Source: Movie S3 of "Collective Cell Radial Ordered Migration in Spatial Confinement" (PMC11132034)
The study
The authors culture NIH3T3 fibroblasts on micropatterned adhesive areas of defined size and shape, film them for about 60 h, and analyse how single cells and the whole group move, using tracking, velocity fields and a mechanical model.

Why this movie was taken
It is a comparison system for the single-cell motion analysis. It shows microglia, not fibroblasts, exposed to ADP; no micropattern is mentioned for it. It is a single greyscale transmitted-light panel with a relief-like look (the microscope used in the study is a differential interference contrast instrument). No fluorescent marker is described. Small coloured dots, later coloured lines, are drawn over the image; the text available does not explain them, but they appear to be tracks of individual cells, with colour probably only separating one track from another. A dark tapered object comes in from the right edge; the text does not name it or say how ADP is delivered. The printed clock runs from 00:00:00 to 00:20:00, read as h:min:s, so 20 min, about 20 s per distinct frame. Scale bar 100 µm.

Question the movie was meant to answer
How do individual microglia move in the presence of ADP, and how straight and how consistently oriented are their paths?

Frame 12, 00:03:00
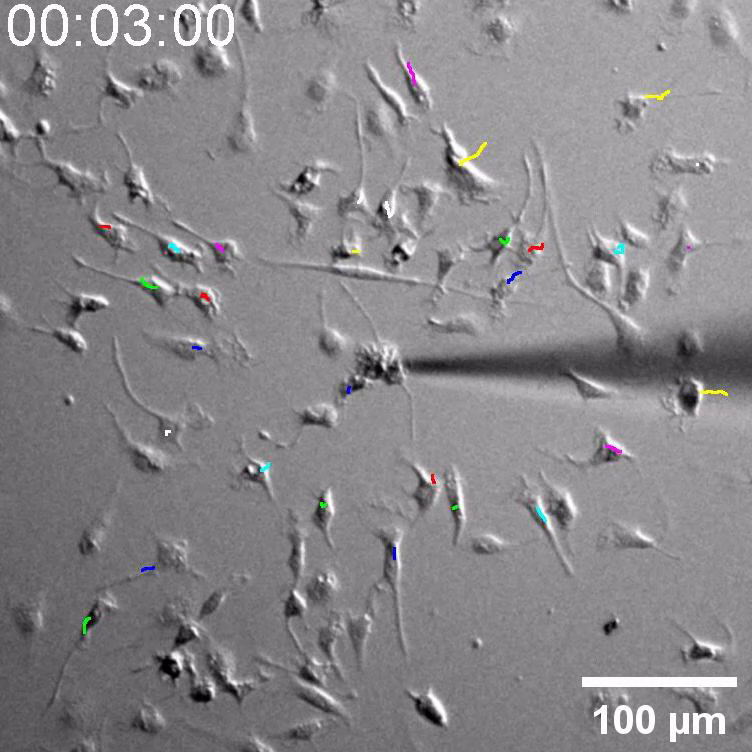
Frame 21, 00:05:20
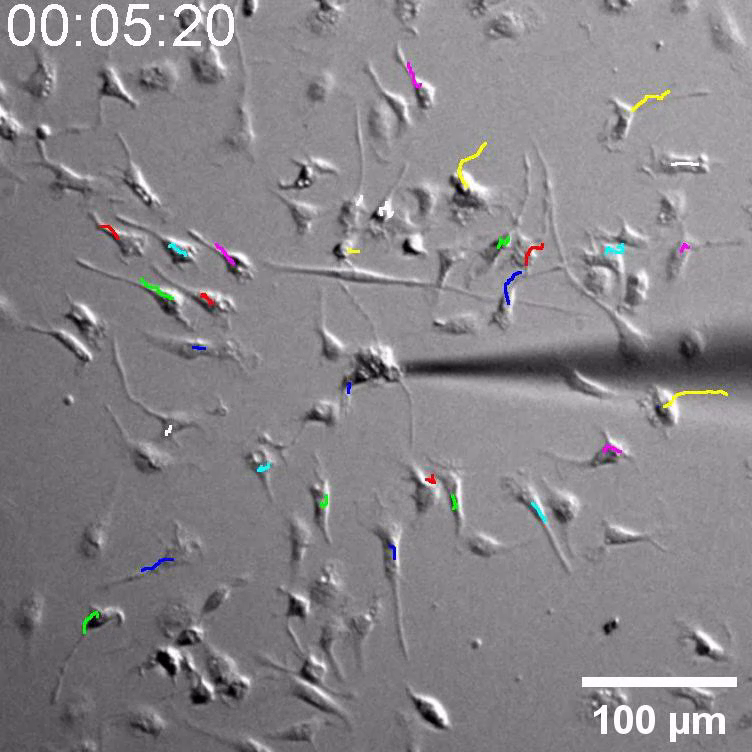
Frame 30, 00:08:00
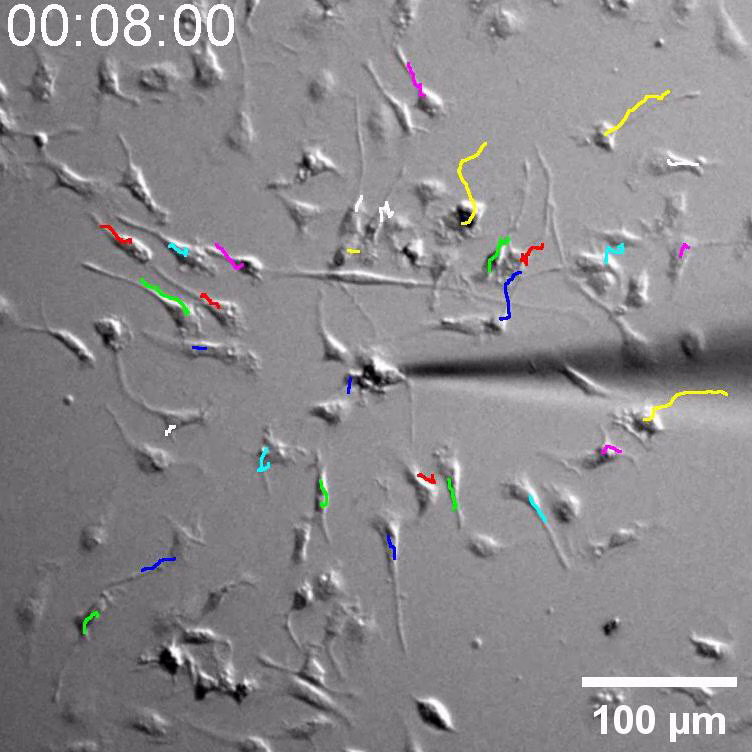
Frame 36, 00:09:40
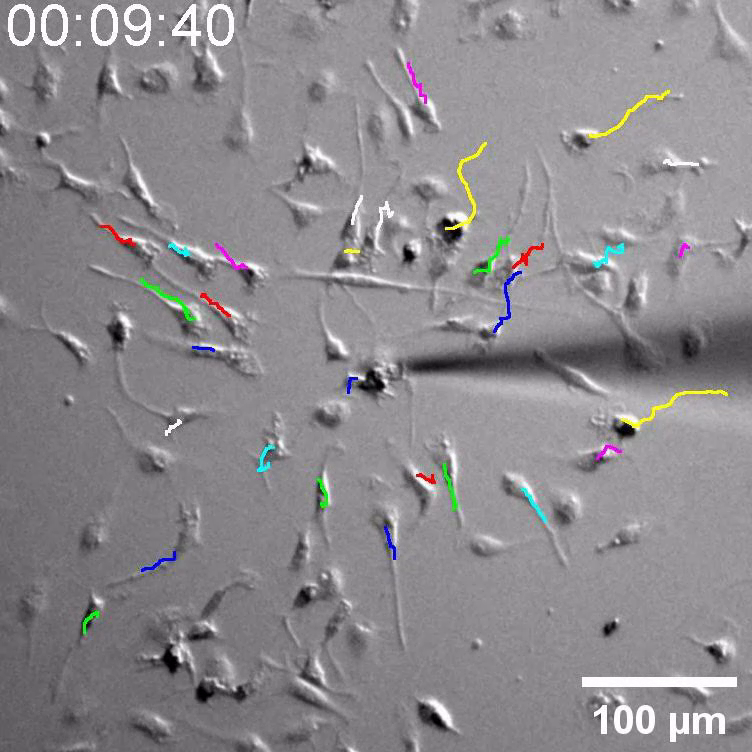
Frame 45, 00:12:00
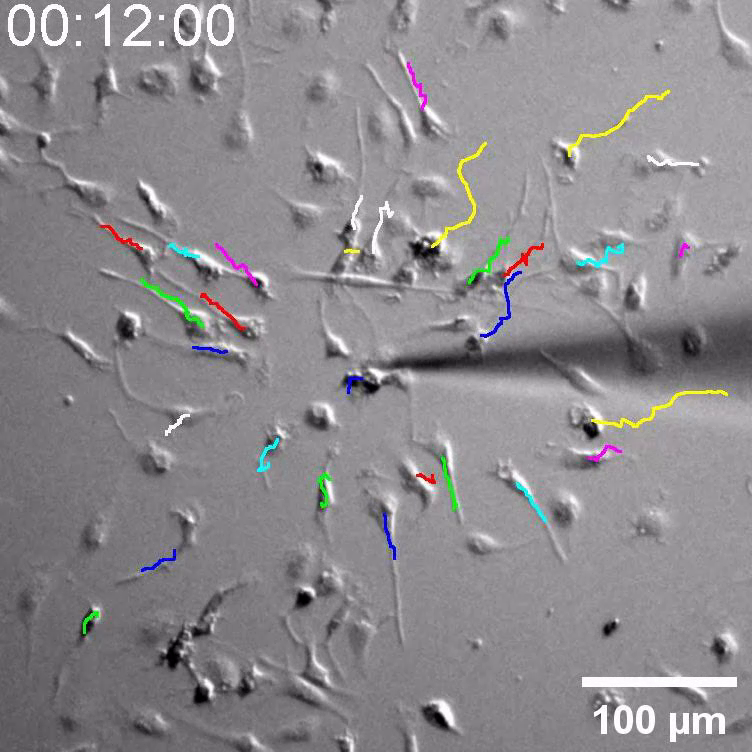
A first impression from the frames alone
Microglia compact into dense, near-round bodies before or during their sustained tipward runs. The frames show several separate cells losing their spread or long-tailed shape, becoming compact and dark, then making sustained runs. The small cell is a ball from about 00:02:40 to 00:10:00, then descends and crosses the elongated process. The large cell is compact from about 00:07 and keeps travelling. The upper-right cell is compact during its fastest run (00:13-00:17). The far-left untracked cell darkens at about 00:07-00:08 and then advances. Spread, long-tailed cells are the slow ones. Inference: a change from adhesive, tail-anchored crawling to a contractile, weakly adherent (amoeboid-like) mode may set speed more than gradient sensing does. The notes treat rounding as a brief loss of adhesion, not as a state shared by runners.

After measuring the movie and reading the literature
Microglia round up without clearly gaining speed
In one 20-minute film, four named microglia crawling towards an ADP pipette do become compact, but at most one of the four settles into faster movement afterwards, and one stays put as a ball until it flattens again.

The reader proposed that microglia drawn to an ADP source compact before or during their runs, and that this switches them to a fast, weakly attached mode. The second part cannot be tested directly: nothing in this single movie measures adhesion, contractility or height.

The shapes are real. In 4 of 4 named cells a compact phase is visible, not explained by drift or repeated frames. A lasting gain in speed afterwards appears in at most one. The ball stayed 73-81 um from the tip for ten minutes, then advanced to 51 um as it lost relief and spread. The far-left cell first retracted, moved at 3 um/min, shifted 11 um during compaction, then ran steadily at 3.3 um/min as a dark body: a compact runner, but no faster. The large cell moved at 8.5 um/min while spread, sped up at 4-6 min as relief rose, and slowed to 4.6 while still dark. The upper-right cell is the possible exception: it reached 9.8 um/min while pale, but its outline was already rounder.

I measured 21 of the authors' 30 tracked cells. Relief, area and circularity did not significantly predict mean speed; darkness did, but not without the three fastest cells. Across the 21 the lag test was null, although it recovered an inserted lead. Of 19 compact, high-relief segments, 10 hardly advanced, as did 55% of the rest.

Some results favour the reader. In 3 of 3 fast cells, outline roundness rises and falls with speed (0.32 detrended, p 0.007); relief leads in two of them, but its group p is 0.083 once detrended. The 18 slower cells show a smaller circularity lead (0.15, p 0.033). The right-hand cell was compact from the start and fastest at its highest relief. These tests are post hoc and uncorrected, so I keep a modest coupling open.

What remains is that 3 of 21 cells travel at 6.8-8.7 um/min against 1.4-4.5 for the other 18, with ruffles ahead of the body. Lamellipodial crawling is my inference.

The source paper uses these cells only as a directed-motion benchmark; Figure S3 has no shape data, and the Experimental Section does not describe the microglia. The nearest paper, PMC8906810, shows ADP-treated microglia that extend processes staying put while a motile one lacks them. PMC6705860 describes pulsed microglial runs preceded by actin waves. The other two movies opened show only fibroblasts.

Verdict: compaction is real; that it sets speed is not supported.

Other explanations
A. Compaction switches cells to a fast, contractile, weakly adherent mode. For: three fast cells end dark; circularity-speed link 3 of 3; the upper-right cell rounds as it speeds up; the large cell speeds up at 4-6 min as relief rises; the right cell's slowest and fastest spells match its lowest and highest relief. Against: ball still while round; far-left 3 um/min before and 3.3 after; large cell slows while dark; no 21-cell lag; compact segments no faster. Adhesion untested. About 0.1.
B. Tail release, not rounding, permits speed. For: many slow cells keep long rear processes, the fast ones lack or lose them. Against: tailed cells still advance 2-4 um/min; tails judged by eye, not counted, release not timed. About 0.25; compatible with the preferred account.
C. Dark relief is only focus or DIC shear direction. For: one plane, one shear direction, relief near 8-bit clipping. Against: outlines also change and neighbours keep contrast. About 0.1 as the whole explanation.
D. Injury or pre-death rounding. For: some static dark bodies. Against: the ball re-spreads and moves. About 0.1, for static bodies only.

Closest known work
Nearest: PMC8906810 (passages opened), human iPSC-microglia in ADP. Same: ADP raises speed; process-extending cells are not displaced while a highly motile cell lacks significant process extension (DIC examples). Differs: uniform ADP, no pipette, no timing of rounding against speed. Left as new: only the weak, post hoc roundness-speed link within three fast cells.
PMC6705860 (passages opened): crawling microglia alternate 10 and 2 um/min about every 2 min; dorsal actin waves precede movement by 1.2-1.4 min. Same speed range and a 1-2 min lead of a body change. Differs: no stimulus; actin waves, not whole-cell compaction.
PMC3086868 (passages opened): keratocytes at low adhesion are small, round and slow. Bears against 'less adherent is faster'; different cell.
PMC4848558 (passages opened): human monocytes alternate broad lamellipodia with compact forms at about 4 um/min; ROCK inhibition left 2D speed unchanged in one assay and the discussion reports about 40% loss at low adhesion. So a contractility contribution is not excluded. Different cell and attractant.
PMC12782555 (passages opened): high- and low-mobility reactive myeloid cells are morphologically similar. Differs: slices, hours.
PMC10449835: abstract only, not opened.

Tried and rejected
Overlay-tip following by new coloured pixels failed (14 um jumps); replaced by progress along each final path, which undercounts back-tracking. First segmentation merged neighbours; watershed still fragments tracks (1575 fragments, 150 usable), so those correlations are only supportive. Segmented area of the ball and of the large cell beside neighbours is unreliable. The follower probably hopped between cells at (632,84) and (620,293); not used. My first claim that the far-left cell moved slower once compact was withdrawn after finer sampling. Focus cannot be fully excluded from one plane. Tails were judged by eye only. ROCK, myosin, adhesion and z-stack tests cannot be run on this file.

